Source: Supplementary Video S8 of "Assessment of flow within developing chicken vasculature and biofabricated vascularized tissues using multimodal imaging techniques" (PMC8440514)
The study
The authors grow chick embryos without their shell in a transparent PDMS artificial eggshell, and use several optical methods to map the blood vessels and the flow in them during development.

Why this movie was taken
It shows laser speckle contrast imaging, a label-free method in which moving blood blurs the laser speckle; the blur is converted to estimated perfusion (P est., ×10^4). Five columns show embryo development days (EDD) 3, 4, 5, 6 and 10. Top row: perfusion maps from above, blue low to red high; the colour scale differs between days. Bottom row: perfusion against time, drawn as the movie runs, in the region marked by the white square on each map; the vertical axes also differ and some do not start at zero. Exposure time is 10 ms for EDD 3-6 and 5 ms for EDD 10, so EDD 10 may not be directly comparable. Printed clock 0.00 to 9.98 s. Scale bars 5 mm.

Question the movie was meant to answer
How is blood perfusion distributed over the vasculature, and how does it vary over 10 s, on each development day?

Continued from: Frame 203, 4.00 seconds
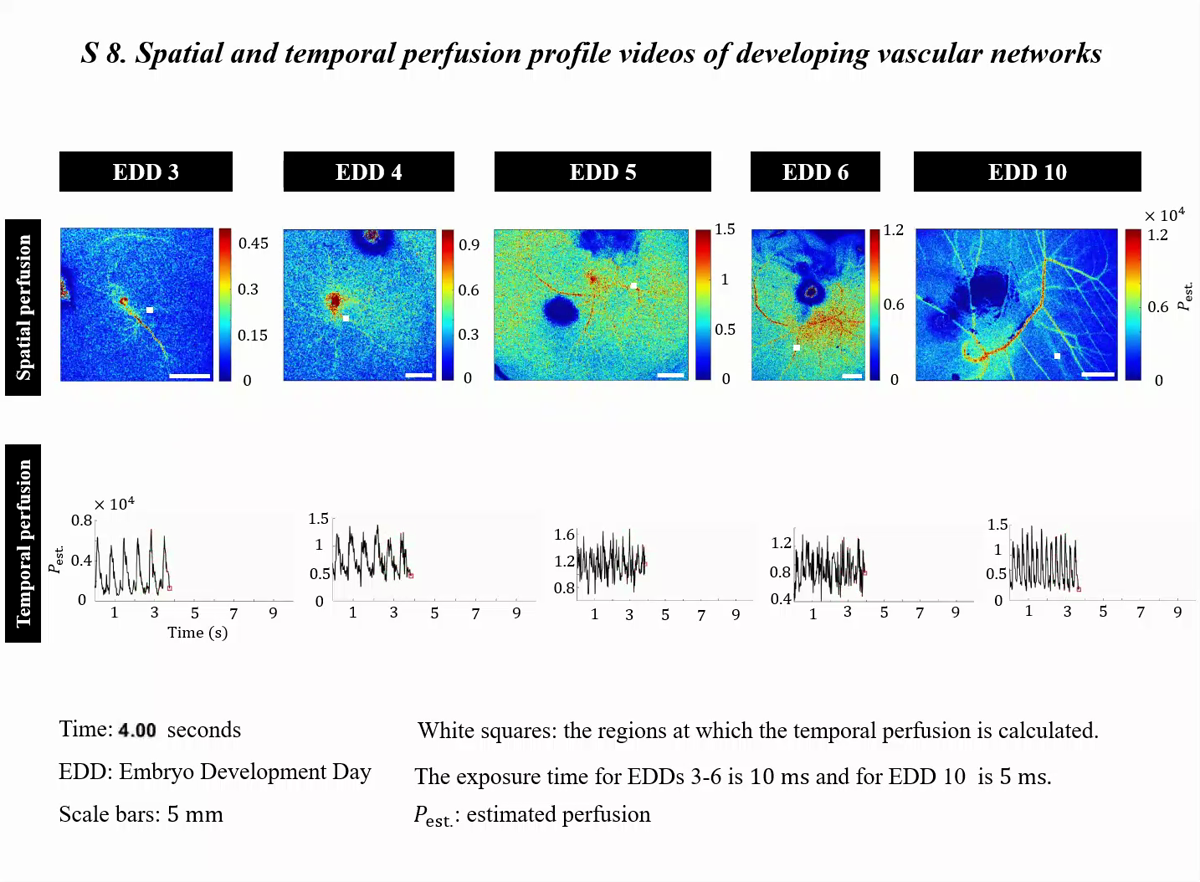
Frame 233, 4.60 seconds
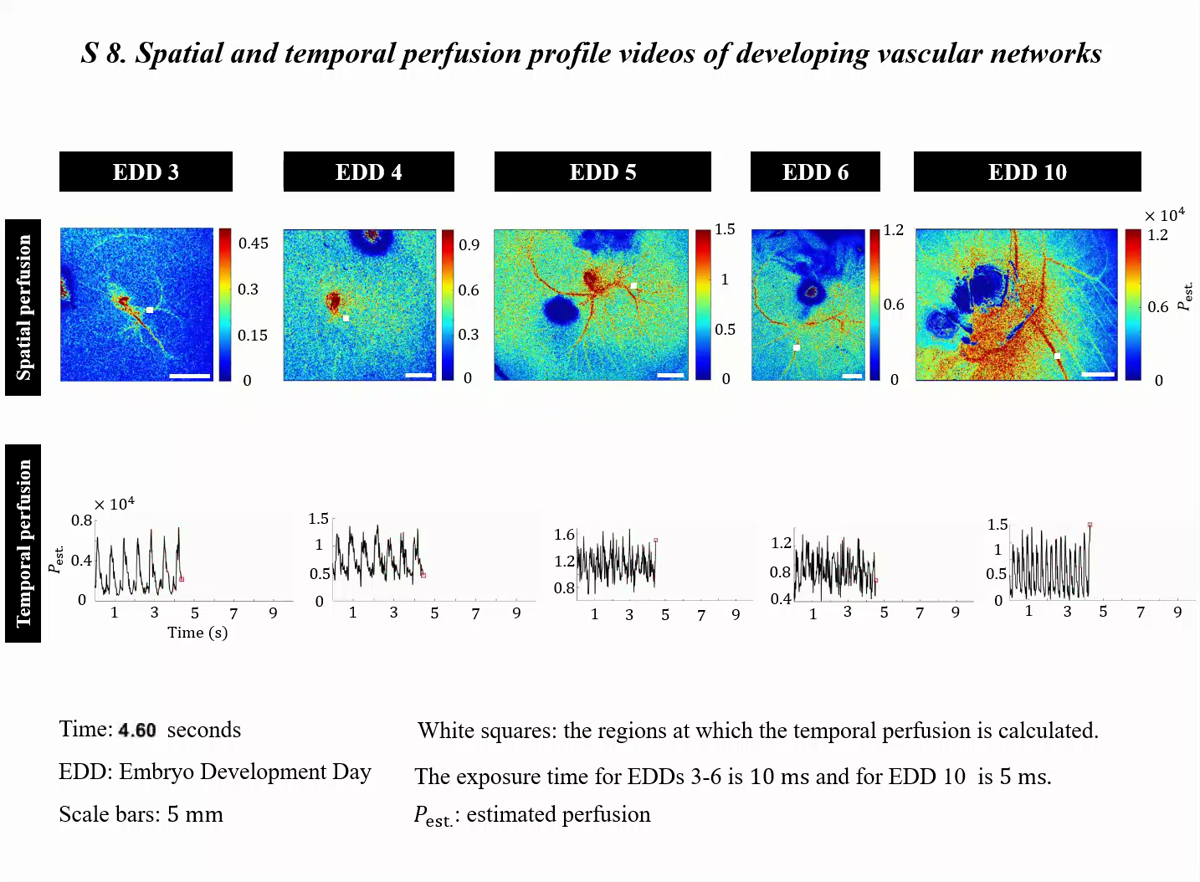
The hearts keep their beat, but the EDD 10 embryo probably also moves. Its straight trunk and sampled branch surge three times, about 0.25 s apart, with the looping vessel swinging only slightly. On the last surge, tissue between the vessels around the dark body region also rises sharply and the sampled site reaches about 1.5 ×10⁴. A pulse confined to vessels would not do this, so movement, perhaps of embryo or amnion, has probably added to the blur and may inflate that peak. The study's brightfield video shows an EDD 10 embryo shifting within seconds. The near-zero strip beside the looping vessel widens amid this signal, as it did in the glow near 0.5 s, so it is probably a failed estimate rather than stopped blood.

At EDD 6 a patch at the probable embryo brightens before the branches surge, twice, about 0.3 s apart. This resembles EDD 5's focus-then-trunks order, so part of that glow may be the beating heart rather than small vessels or whole-embryo movement.

EDD 3 and 4 complete another fill, ejection and run-down.

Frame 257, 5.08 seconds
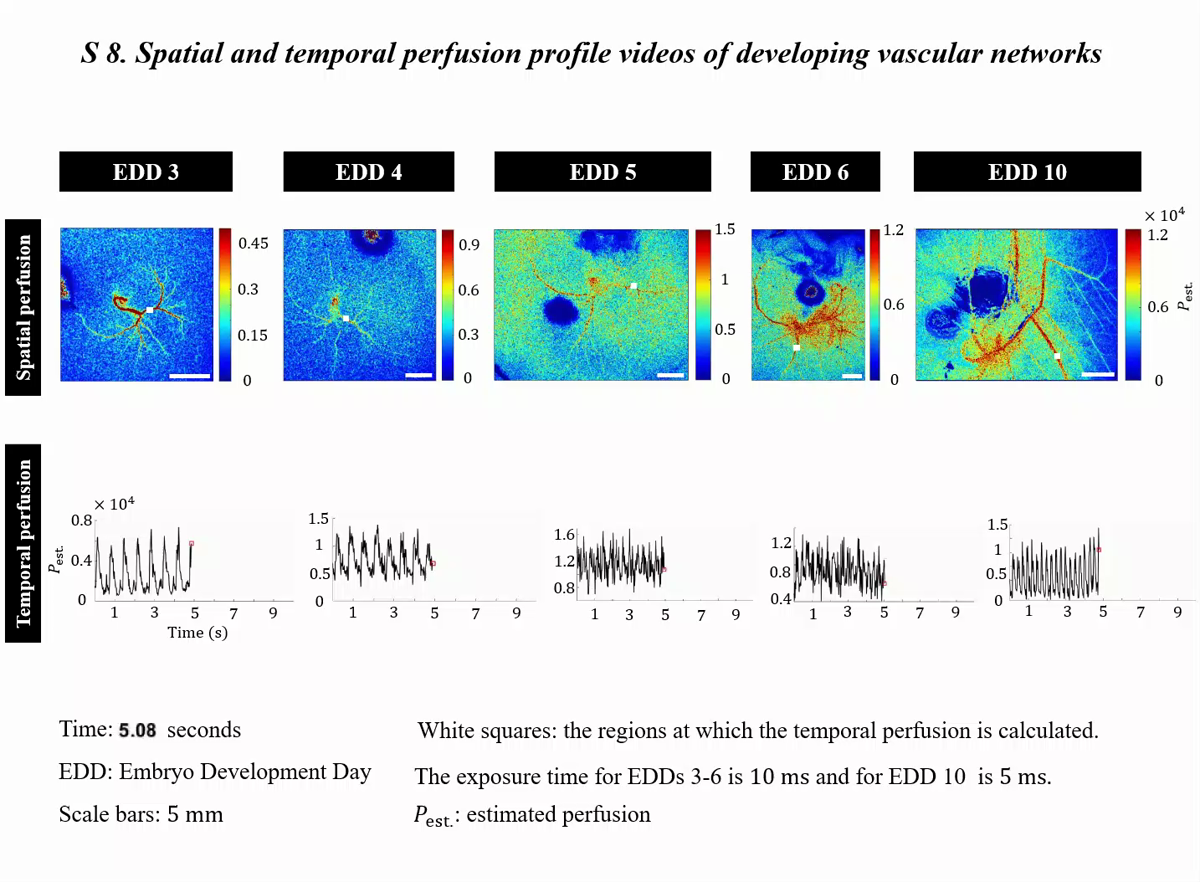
At EDD 10 the heart keeps ejecting while the added tissue signal fades, so the two are separate processes. The straight trunk and sampled branch surge at 4.60, 4.84 and 5.08 s, but the glow between the vessels is smaller at each surge. A brief movement settling down, probably of embryo or amnion, explains this better than blood flow, and the dark body region also changes outline. The surges are about 0.25 s apart, near 240 per minute, the same pace as before the movement. The looping vessel again dips only slightly between surges. Its near-zero strip persists throughout, supporting a failed estimate. The EDD 10 curve has been redrawn lower, so my 1.5 ×10⁴ peak is uncertain.

At EDD 6 the patch at the probable embryo again intensifies before the branches spread, as expected if it includes the heart. EDD 5 completes a focus-then-trunks beat, EDD 4 ejects and runs down to fine radial vessels, and EDD 3 goes from near-silent arteries to a new ejection, about 0.55 ×10⁴.

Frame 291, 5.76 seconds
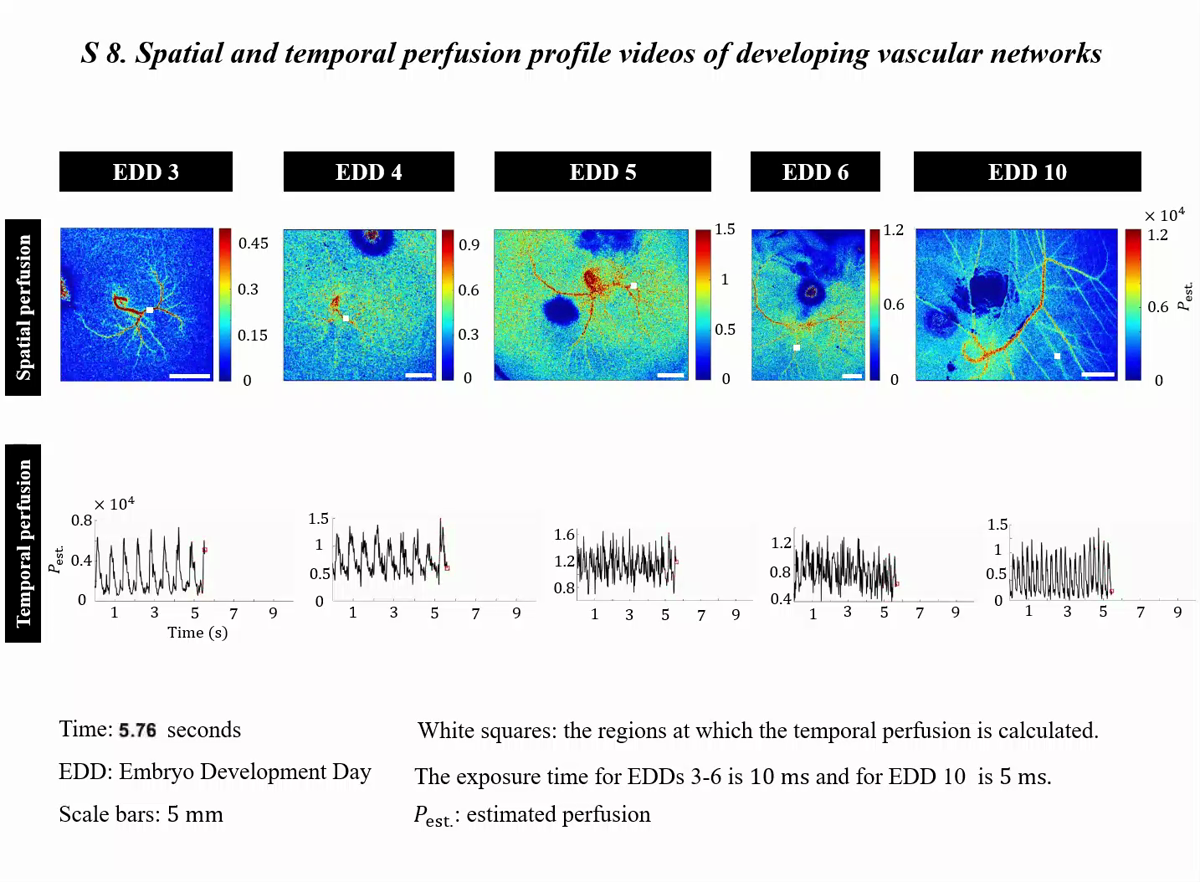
The EDD 3 heart now shows its cycle more completely, with return flow stopping just before ejection. As the arteries empty, the slender vessel stands out until about 5.44 s. A small rise then appears in the curved channel and at the sampled site near 5.54 s, the focus brightens slightly, and the slender vessel has nearly vanished by 5.62 s. The curved channel and arteries surge at 5.66 s. This order fits a vein filling the heart until atrial contraction briefly halts inflow, although the chambers are not resolved.

EDD 4 goes from active focus to full arterial filling, with a sampled peak near 1.5 ×10⁴, its highest so far, and then runs down. The EDD 5 focus leads its trunks twice, about 0.36 s apart. At EDD 6 the curved vessel remains distinct when the branches quieten, so it may be a vein.

At EDD 10 the tissue glow subsides, fitting movement that has ended, and the looping vessel is clear while the sampled branch is low.

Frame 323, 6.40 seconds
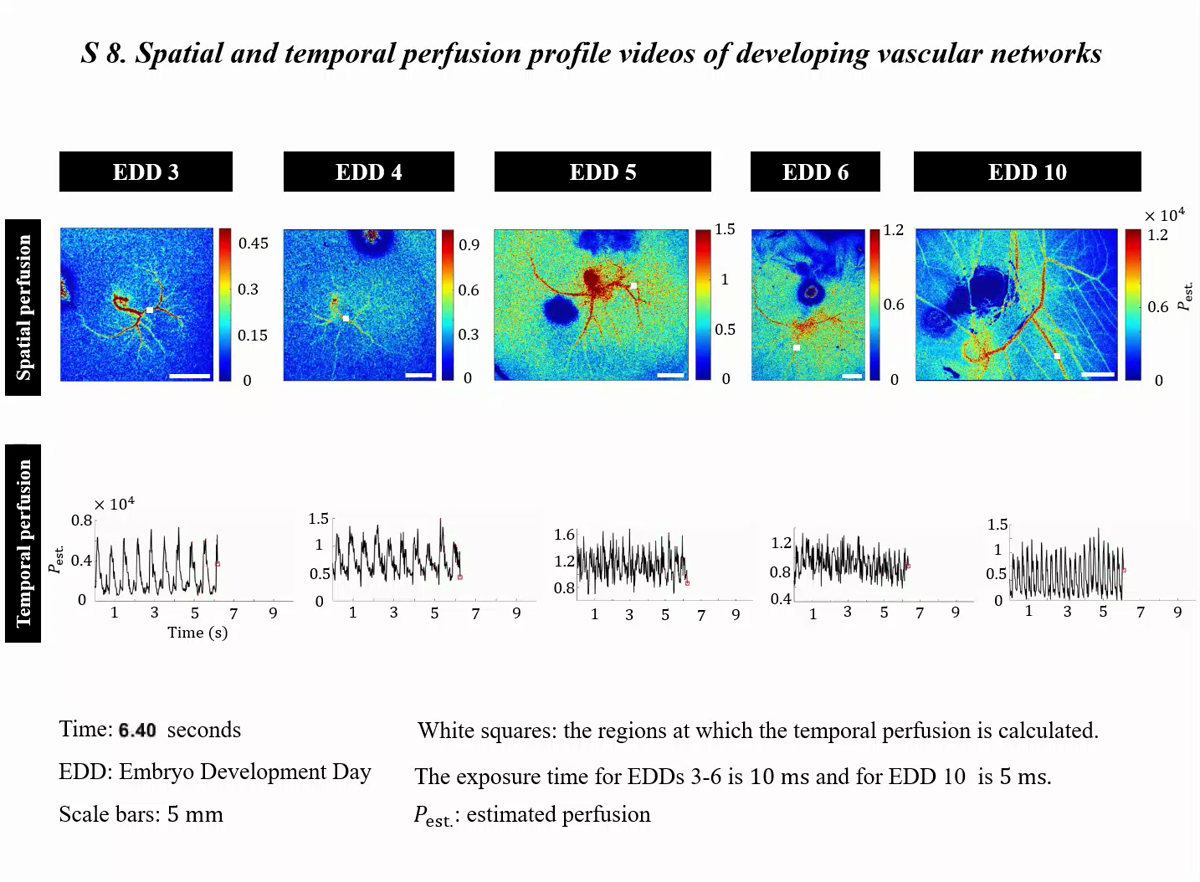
The hearts complete another beat, and the extra-embryonic vessels keep filling and draining in a repeatable order. At EDD 3 the arteries empty, the slender vessel becomes the clearest path at 6.06 s with a faint arc near the vascular margin, then both fade before the arteries surge again. The arc follows the slender vessel's timing, so it may be another venous channel. Successive ejections are about 0.66 s apart, near 90 per minute. EDD 4 goes from active focus to curved channel, branches, then fine radial vessels.

The EDD 5 focus leads its trunks twice, about 0.36 s apart. At EDD 6 the curved vessel surges with the branches at 6.16 s, weakening my suggestion that it is a vein.

At EDD 10 the straight trunk and sampled branch surge at 5.84 and 6.06 s and rise again by 6.40 s. The near-zero strip beside the looping vessel is visible with only modest tissue signal, so a failed estimate there need not involve embryo movement.

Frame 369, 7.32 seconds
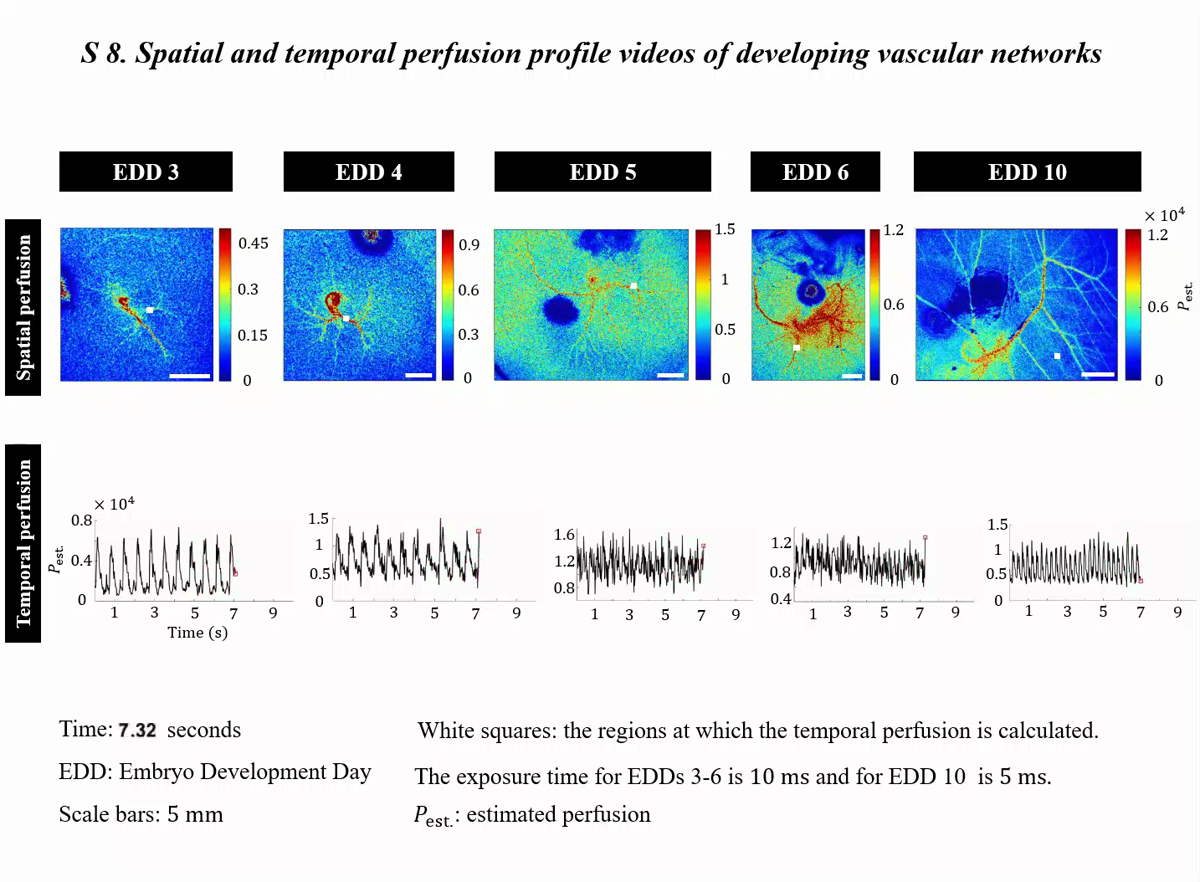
The hearts fill and eject again, and at EDD 6 the outflow is now clearly carried by vessels. The branches beside the embryo surge at 7.00 and 7.32 s, with a quiet phase between, and resolve into a branching tree while the curved vessel strengthens with them. This supports arterial pulses over the embryo movement I favoured for the broad glow, and further weakens the curved vessel as a vein.

At EDD 3 the curved channel re-activates by 7.00 s; as the arteries then empty, the slender vessel becomes the strongest path, as expected of venous return. EDD 4 goes from focus to curved channel, branches and back, with ejections at 6.64 and 7.28 s. That is 0.64 s, about 94 per minute, so its rhythm has held. EDD 5's trunks surge about 0.36 s apart.

At EDD 10 the between-vessel signal rises with the 6.86 s arterial surge and is gone by 7.00 s, so pulse-driven tissue motion probably contributes too. Its redrawn curve lifts past troughs to about 0.35, making my 0.2 readings unreliable.

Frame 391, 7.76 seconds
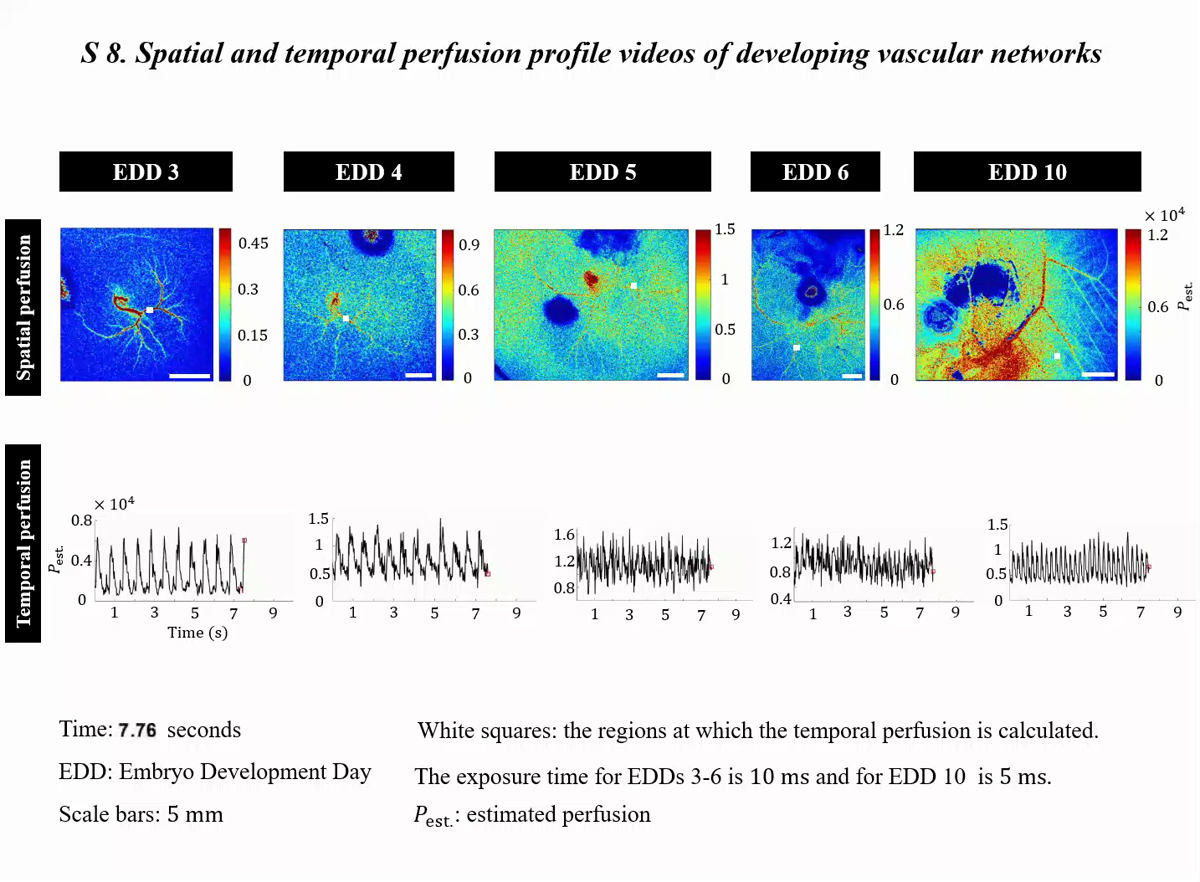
The EDD 10 embryo or its membranes probably move again, on a slower course than the heartbeat. A patch below the dark body region brightens at 7.52 s while the straight trunk is dim. The signal then spreads through tissue between the vessels and is widest at 7.76 s, after the 7.60 s arterial surge has ebbed. That timing weakens my pulse-driven explanation for this episode and favours independent movement, as does the changing outline of the dark region.

At EDD 3 the slender vessel strengthens as the arteries empty, then nearly vanishes at 7.68 s while the focus is active. The arteries fill next and the sampled site reaches about 0.6 ×10⁴. This second clear sequence supports venous inflow pausing just before ejection.

EDD 4 runs down and re-activates its focus. The EDD 5 focus precedes its trunks, and EDD 6's patch at the probable embryo precedes its branches, whose surges are about 0.28 s apart.

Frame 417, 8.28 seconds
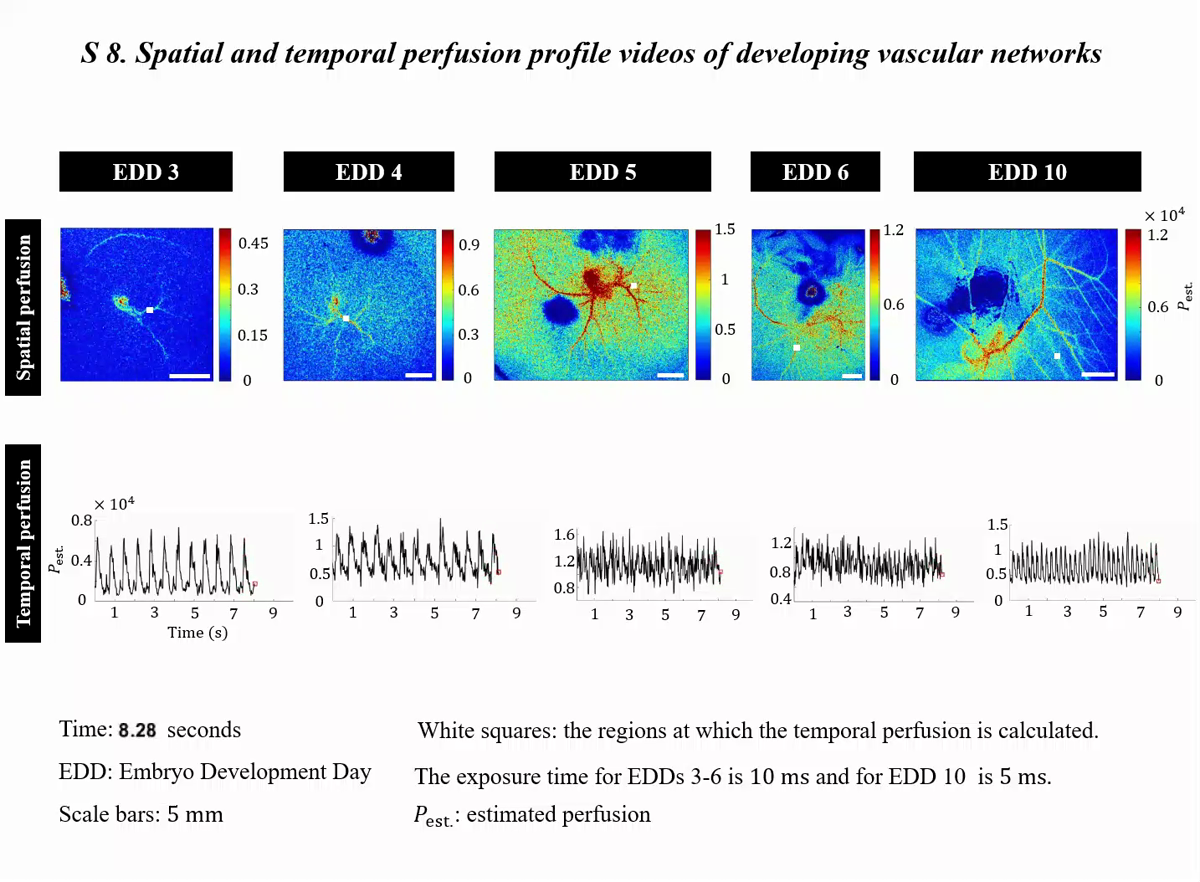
The EDD 10 movement now dies away while the heart keeps ejecting. The straight trunk surges at 7.94 and 8.18 s, but the glow between vessels shrinks across both beats. By 8.28 s it has resolved into the looping vessel and its tributaries. This decay, slower than the heartbeat, supports a separate movement of embryo or membranes that had hidden vessel flow.

At EDD 3, as the arteries run down, the slender vessel and the arc at the vascular margin strengthen together by 8.02 s. The arc's repeated late appearance supports a venous channel; in chick yolk sac, a marginal sinus drains toward the heart through veins, and this may be it. In the study's companion artery-vein video, both vessels stand out in the EDD 3 map averaged at minimum perfusion, as veins should.

EDD 4 goes from active focus through curved channel and branches to fine radial vessels. The EDD 5 focus leads its trunks twice, about 0.38 s apart. At EDD 6 the patch precedes branch surges about 0.28 s apart, with the curved vessel surging too, so it is probably an artery rather than the vein I first suggested.

